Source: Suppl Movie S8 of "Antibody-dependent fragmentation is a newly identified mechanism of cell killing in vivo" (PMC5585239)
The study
The authors use spinning-disk confocal intravital microscopy of the liver in living, anaesthetised mice to follow what happens to invariant natural killer T (iNKT) cells after injection of an antibody against the chemokine receptor CXCR3 (clone CXCR3-173), and what role Kupffer cells, the resident liver macrophages, play.

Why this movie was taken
It tests the part played by the sugars on the antibody, which affect binding to Fc receptors. CXCR6-GFP knock-in mice received 200 µg of CXCR3-173 deglycosylated with PNGase F (the legend says only "CXCR3-173"; its title and the text say deglycosylated). Bright green: GFP+ cells, mostly iNKT cells (at least 60–80% in liver); dull green: hepatocytes; blue: anti-PECAM-1, sinusoid vessels; magenta (pale pink in the frames): anti-F4/80, Kupffer cells. Single panel. Imaging began immediately after injection; stated as 4 frames per minute for 30 min, but the file has 105 frames (about 26 min at that rate) and no clock. Scale bar 25 µm.

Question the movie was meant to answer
How do the bright green cells behave, in movement and shape, in the sinusoids and around Kupffer cells after this antibody is given?

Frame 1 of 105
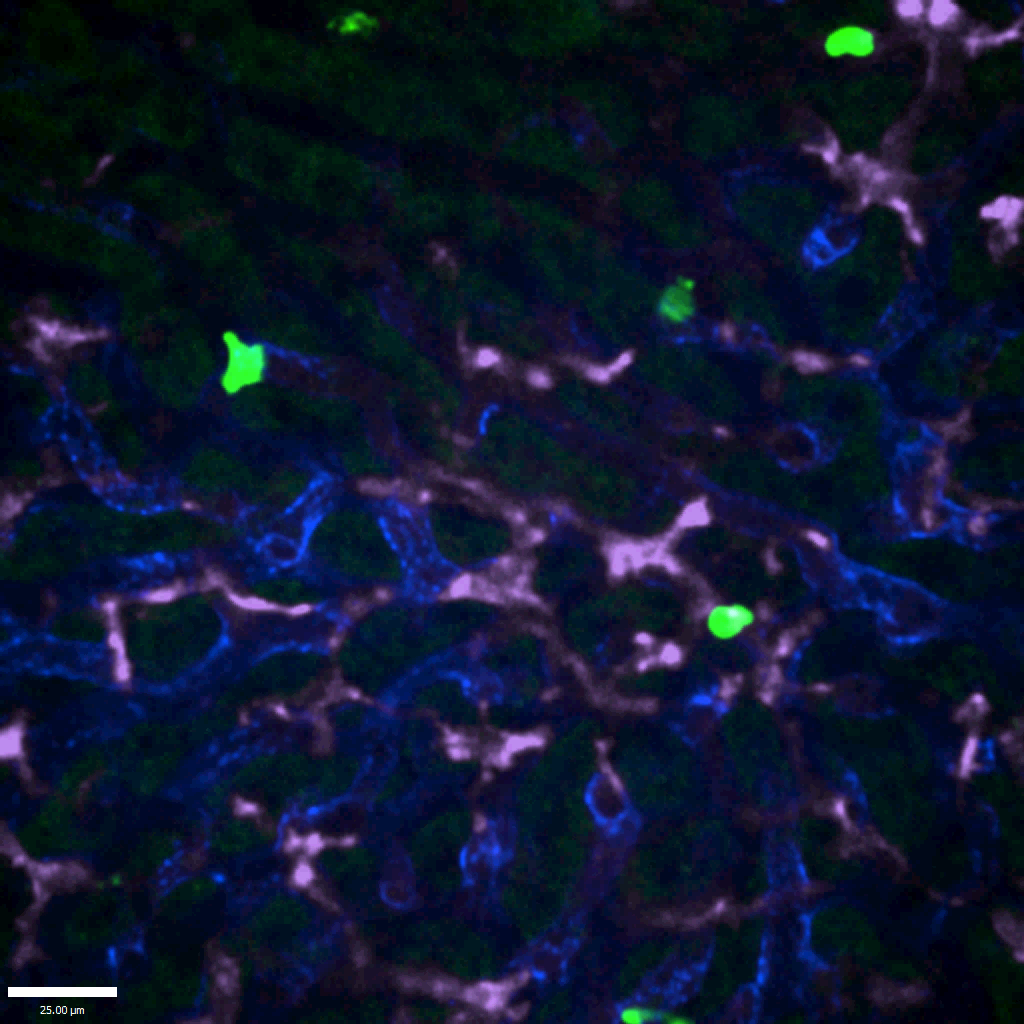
The liver sinusoids are low-flow capillaries, marked here by PECAM-1, that thread between plates of faintly autofluorescent hepatocytes. Kupffer cells sit inside them, and their F4/80-stained bodies send branching arms along and across the lumen, where they can sample blood and capture antibody-coated targets through Fc receptors. CXCR6-GFP cells, mostly iNKT cells, share this space. In resting liver they are known to patrol by crawling along the endothelium, with or against flow, which brings them repeatedly past Kupffer cells.

CXCR3-173 should coat any of these cells that carry CXCR3. Its Fc sugars normally help Fc receptors hold the antibody, so PNGase F treatment should weaken a Kupffer cell's grip while leaving antigen binding largely intact. The experiment therefore asks whether iNKT cells keep patrolling or are stopped, rounded or damaged when that link is impaired.

At the start, about six GFP+ cells are scattered through an intact vessel and macrophage network. One is angular with pointed protrusions, as a crawling cell could be; another is elongated. A compact, rounded cell with a small bulge lies against a Kupffer cell arm, which could be a passing contact or early capture. Two are dimmer, perhaps partly out of focus or expressing less GFP. A single frame cannot show whether any are moving.

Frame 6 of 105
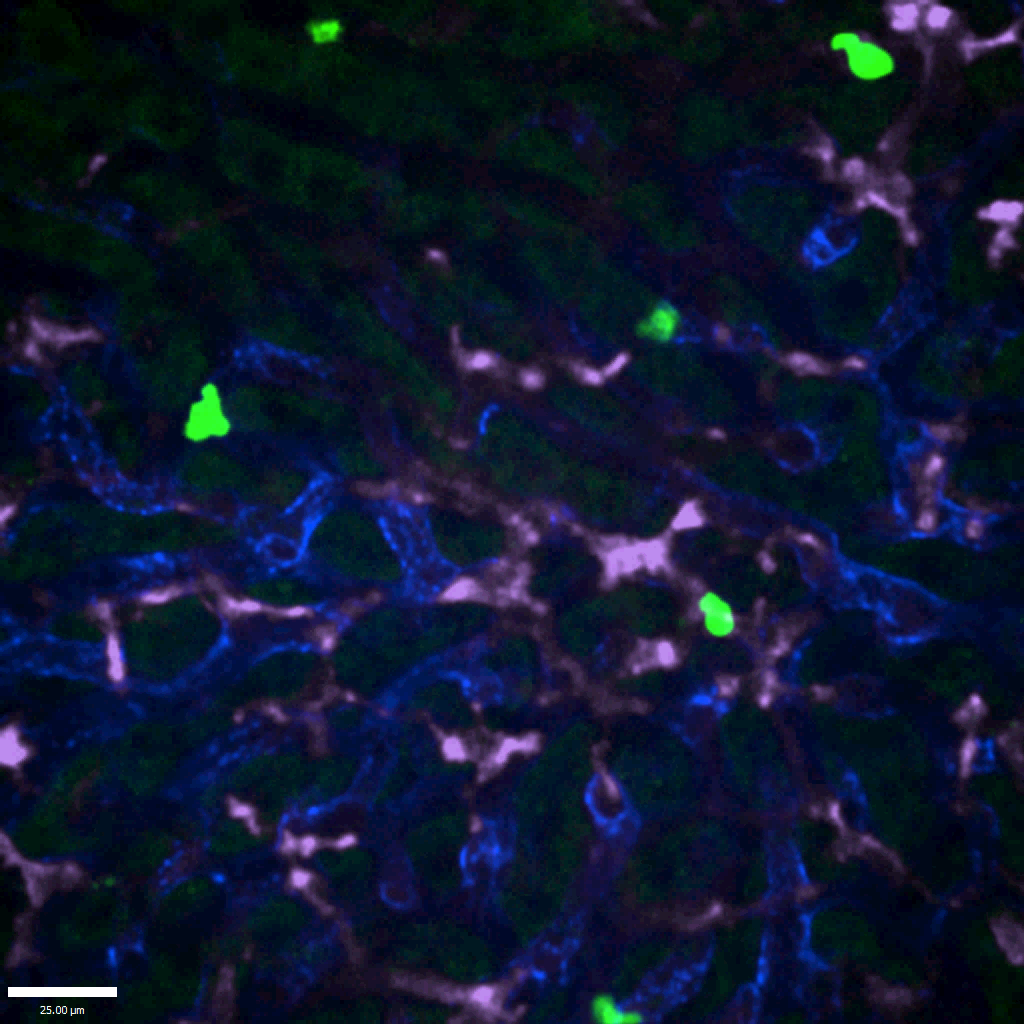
The GFP+ cells are crawling, so just after injection the antibody has not arrested them. The angular cell shows the cycle most clearly: it pushes a lobe forward, draws out into a dumbbell, then gathers its body at the new front with a narrow knob trailing behind, probably a uropod pulled in by actomyosin contraction. It travels about 14 µm in roughly 75 s, near 11 µm/min, within the range reported for patrolling hepatic iNKT cells. The others shift less, and one heads the opposite way while the vessels stay in place, which fits active migration better than tissue drift or passive carriage in blood.

The cell beside the Kupffer cell arm moves only about 3 µm, but it is not inert. It extends a point away from the macrophage body, withdraws it, then protrudes from another side. This looks more like probing or turning than firm capture, though a loose tether remains possible. It is too early to credit the missing sugars: the antibody may simply need more time.

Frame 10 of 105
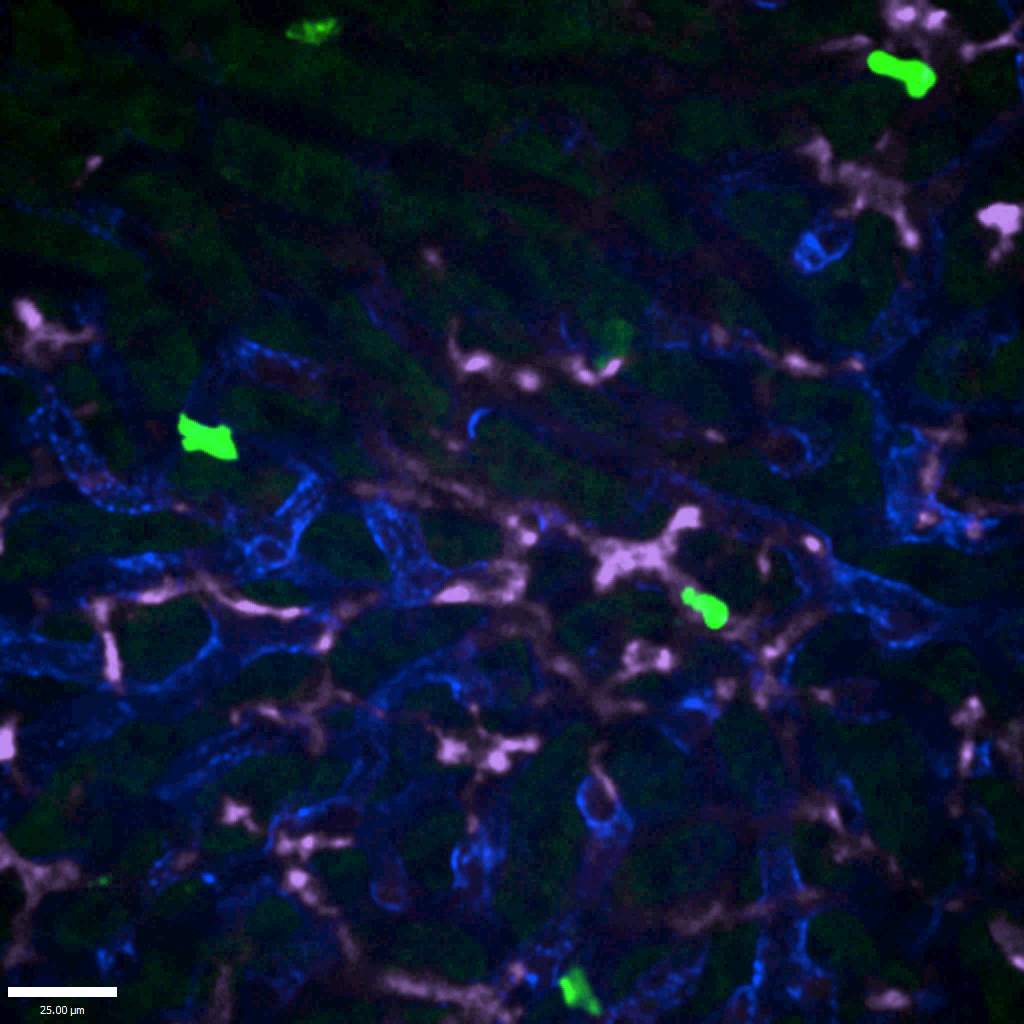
At about two minutes the GFP+ cells are still crawling and steering for themselves, with no sign of arrest or rounding. The angular cell appears to choose a path: its broad base splits into two lobes around a hepatocyte, one lobe becomes dominant, and the narrow rear with its knob is drawn in, so it ends as a bar on a new axis. Competing actin-rich fronts, with the losing one retracted by actomyosin, would probably produce this.

The cell in the upper vessels, a different one, covers about 10 µm in 60 s and stretches into a dumbbell just beside a Kupffer cell. Another moves about 11 µm toward a Kupffer cell arm while fading. Because it keeps travelling as it dims, it is probably leaving the focal plane, though GFP leakage cannot be excluded.

The cell on the central Kupffer cell arm barely advances, but now extends a knob toward the macrophage body. That reverses its earlier outward probing and keeps a loose tether possible, yet it remains active, not immobilised.

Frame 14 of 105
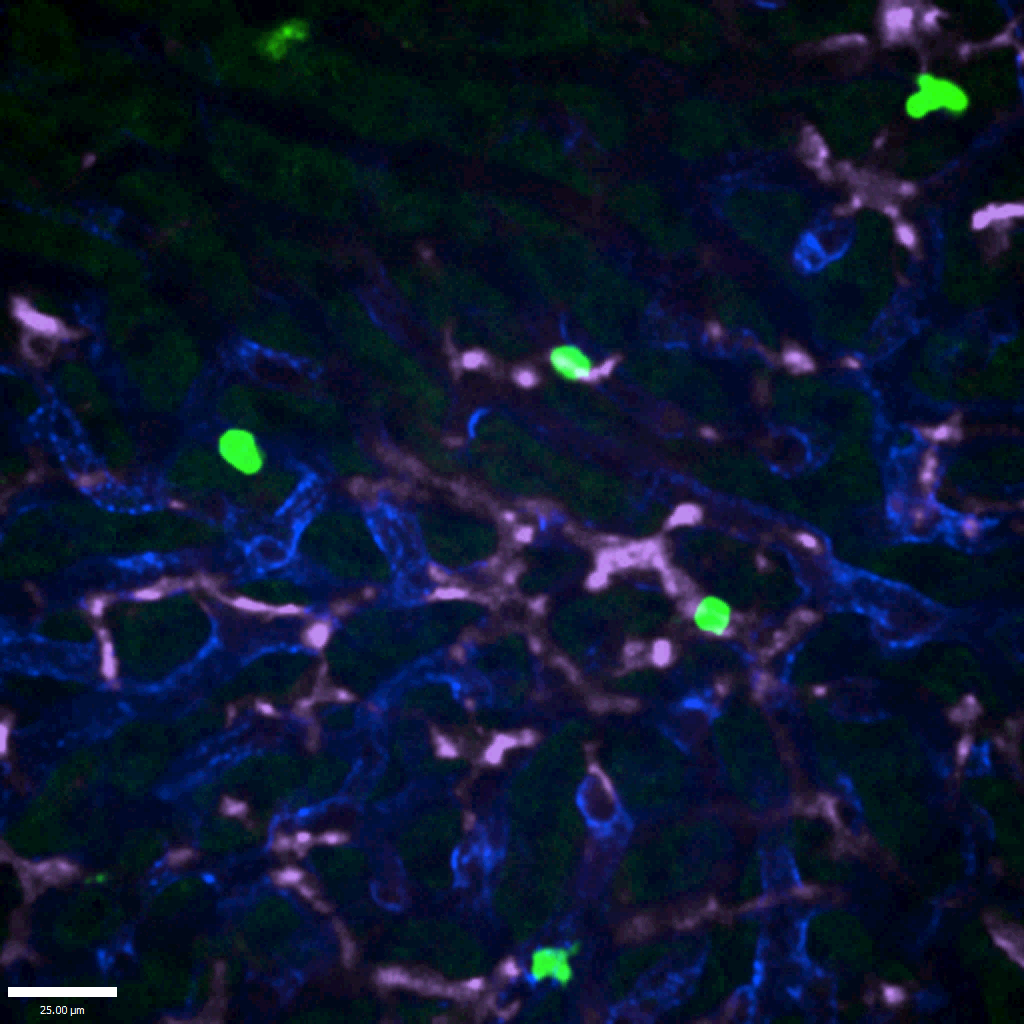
Several GFP+ cells keep crawling but pass through compact, rounded phases, so the first signs of rounding appear here without general arrest. The bar-shaped cell completes its turn by drawing in its angular ends, becoming a smooth ovoid. It advances about 8 µm in 60 s, mostly early, then slows. Loss of polarity between actin-driven protrusions could explain this, as could early antibody stress; renewed protrusion would favour the first.

The cell that faded earlier comes back at full brightness on the far side of the Kupffer cell arm, first as a small spot, then as a whole oval. It therefore changed depth without losing its GFP, so I would now drop leakage. Passing the macrophage did not trap it, although it still overlaps the arm.

Two others remain branched and cover about 9 µm each. The central Kupffer-associated cell retracts its knob, rounds up and shifts only about 2 µm, making it the strongest candidate for retention, still unproven.

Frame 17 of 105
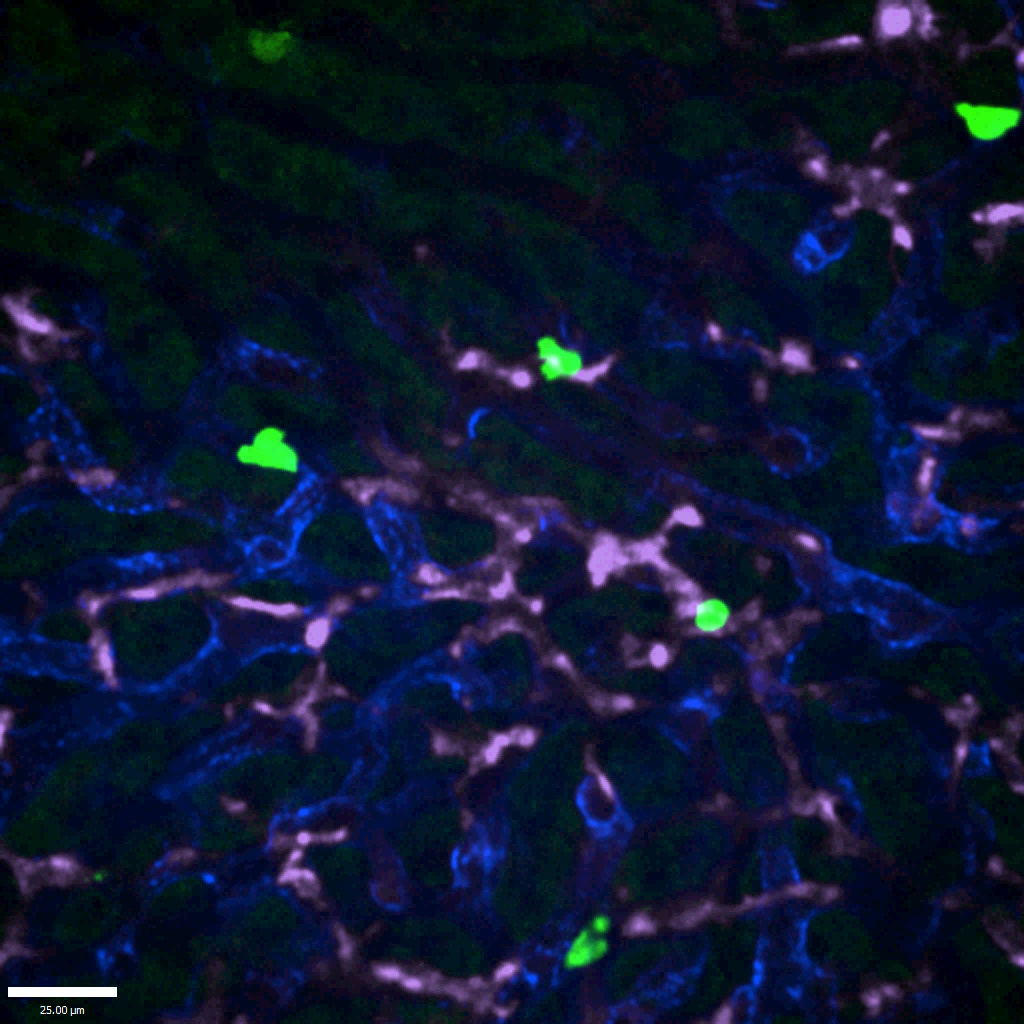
About four minutes after injection, the GFP+ cells still migrate, and renewed protrusion in the smooth ovoid cell shows that its rounding was reversible. It first puts out a point at its rear, then lobes, and picks up speed over 45 s to cover about 6 µm. I now favour a pause between actin-driven fronts over early antibody stress.

The cell farthest along the upper vessels gathers its lobes into a wedge with a trailing point and moves steadily at roughly 17 µm/min. The lowest cell travels about 10 µm, sending a knob toward a Kupffer cell arm; its patchy, dimmer GFP probably means it is partly out of focus, though early blebbing is possible.

The cell overlapping the upper Kupffer arm stays smooth, then abruptly grows several knobs while shifting only about 3 µm: pseudopods or blebs. The central Kupffer-associated cell is now round and essentially stationary, strengthening the case for retention. Weakened Fc binding could still leave some tethering, but one cell cannot show that.

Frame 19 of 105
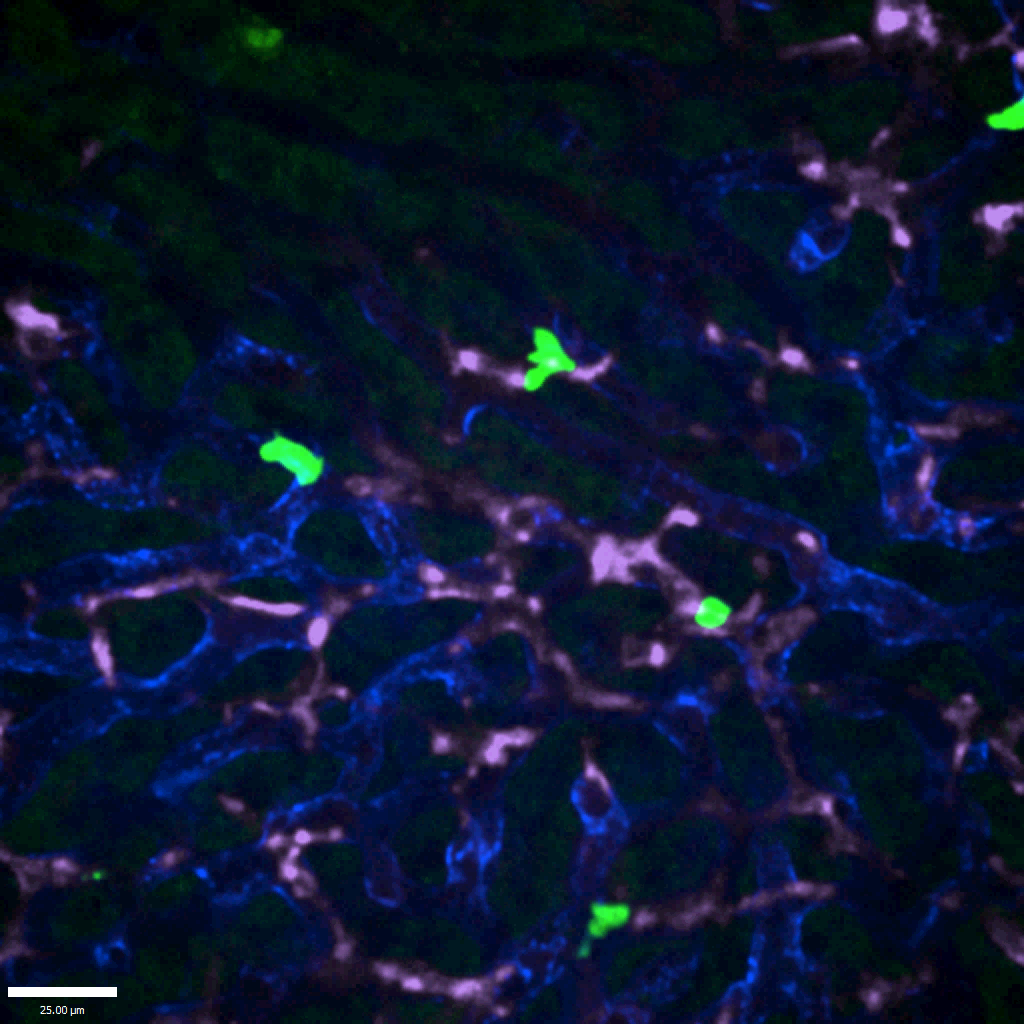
Around four and a half minutes after injection, most GFP+ cells are still crawling actively. The lowest cell moves its body through a narrow waist: the knob beside the Kupffer cell arm swells as the rear thins to a faint tail, carrying the cell about 7 µm in 30 s. That orderly transfer, probably actin pushing in front and myosin squeezing behind, makes my earlier blebbing suggestion unlikely.

The cell on the upper Kupffer arm barely shifts, but its knobs lengthen into three tapering branches, one running along the macrophage. Sustained growth favours pseudopods over blebs, so it is probably exploring several routes rather than being held passively.

The formerly ovoid cell broadens, then quickly pulls its lobes into a bent bar at a sinusoid junction, covering about 6 µm, mostly in the last 15 s. The fastest cell is leaving the field at a similar speed to before. Only the central Kupffer-associated cell stays put; its outline turns slightly angular, too small a change to count as escape.

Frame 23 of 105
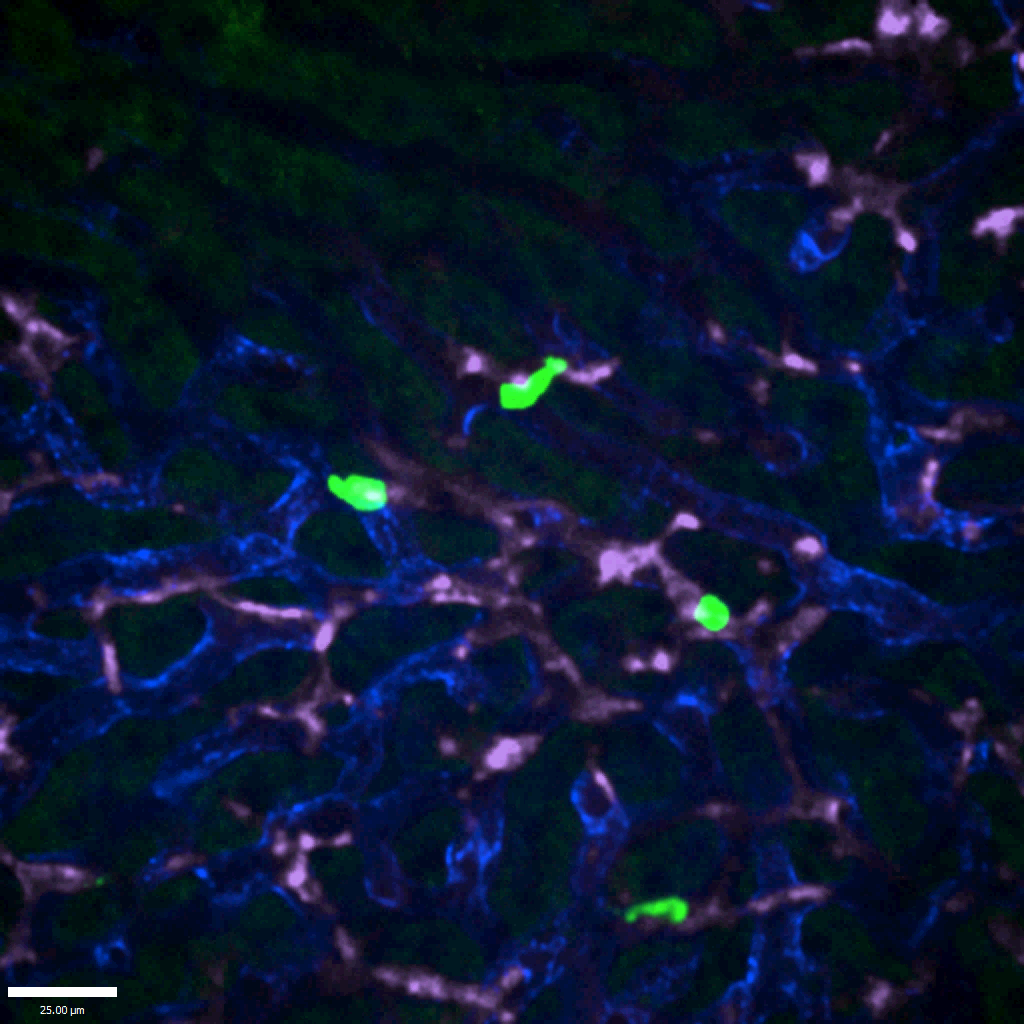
At about five and a half minutes, GFP+ cells still migrate freely, even while touching Kupffer cells. The cell at the sinusoid junction commits to a single front: after a slow first step it accelerates, covering about 17 µm in 60 s with a narrow knob, probably a uropod, trailing. It slows slightly as its front meets a faint Kupffer cell arm; one step is too little to call capture.

The cell on the upper Kupffer arm resolves its three branches. The lower one fills while the others are drawn in, leaving a bar with a rear knob that has moved about 7 µm across the arm. This supports exploration over passive holding.

The lowest cell stretches along a Kupffer arm, advancing about 12 µm and shortening its faint tail.

The central Kupffer-associated cell alone stays round and fixed for another minute, so retention remains plausible for it. The fastest cell has left. Some F4/80 outlines change together across the field, suggesting a focal shift rather than macrophage remodelling.

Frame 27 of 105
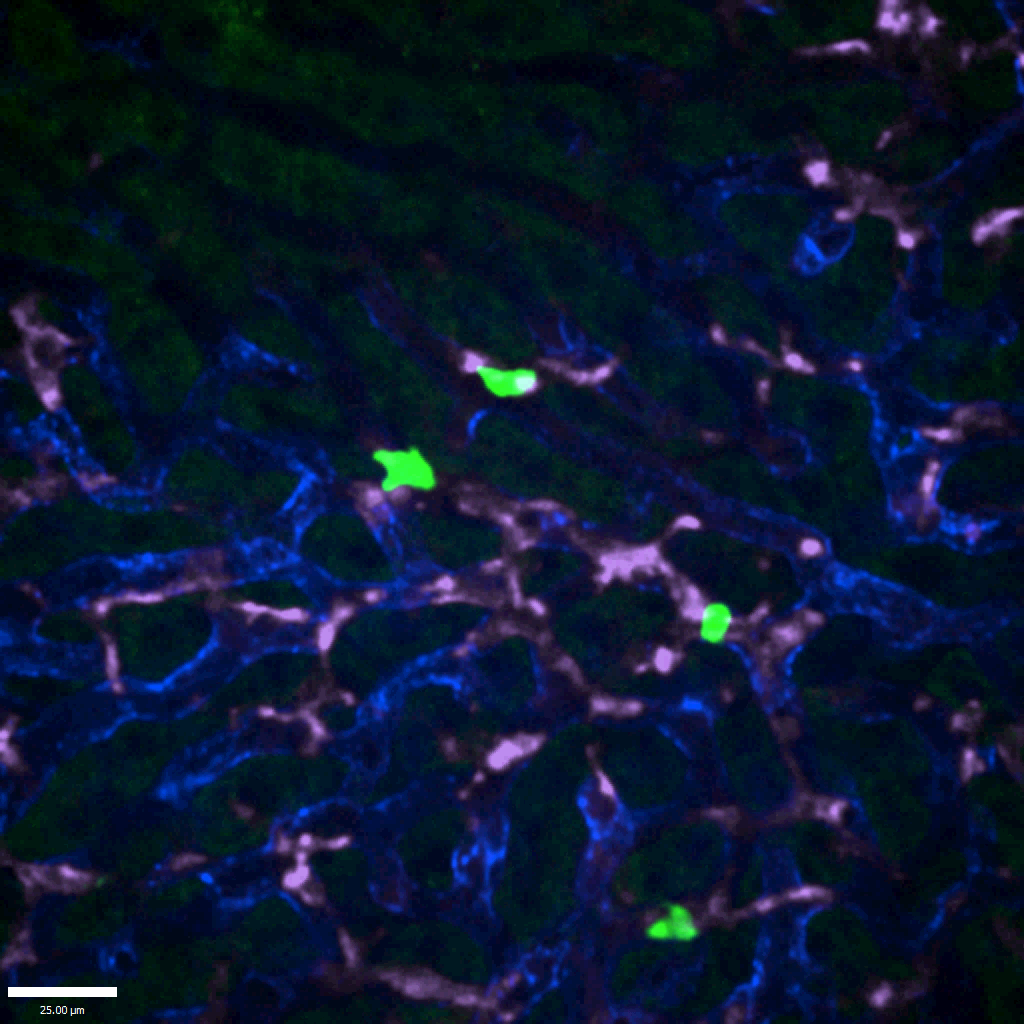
Around six and a half minutes after injection, contact with Kupffer cells slows or redirects some GFP+ cells without holding them. The cell that had met the faint Kupffer arm swings aside: its front broadens, its trailing knob is drawn in, and it moves over and past the arm, covering about 12 µm in 60 s. It slows from about 4 to 2.5 µm per step and ends star-shaped with several points. That fits competing actin-driven fronts as it searches for a route, and argues against capture.

The upper cell pulls in its rear knob, bends around a bright F4/80 spot and sends a new point toward the macrophage body. It advances only about 5 µm, gliding along the Kupffer cell.

The lowest cell gathers its tail within 30 s, then stalls as a lobed body near its Kupffer arm, probably repolarising.

The central cell becomes slightly oval and creeps about 2 µm, still at the arm's tip. It is not completely fixed, but a tether remains plausible.

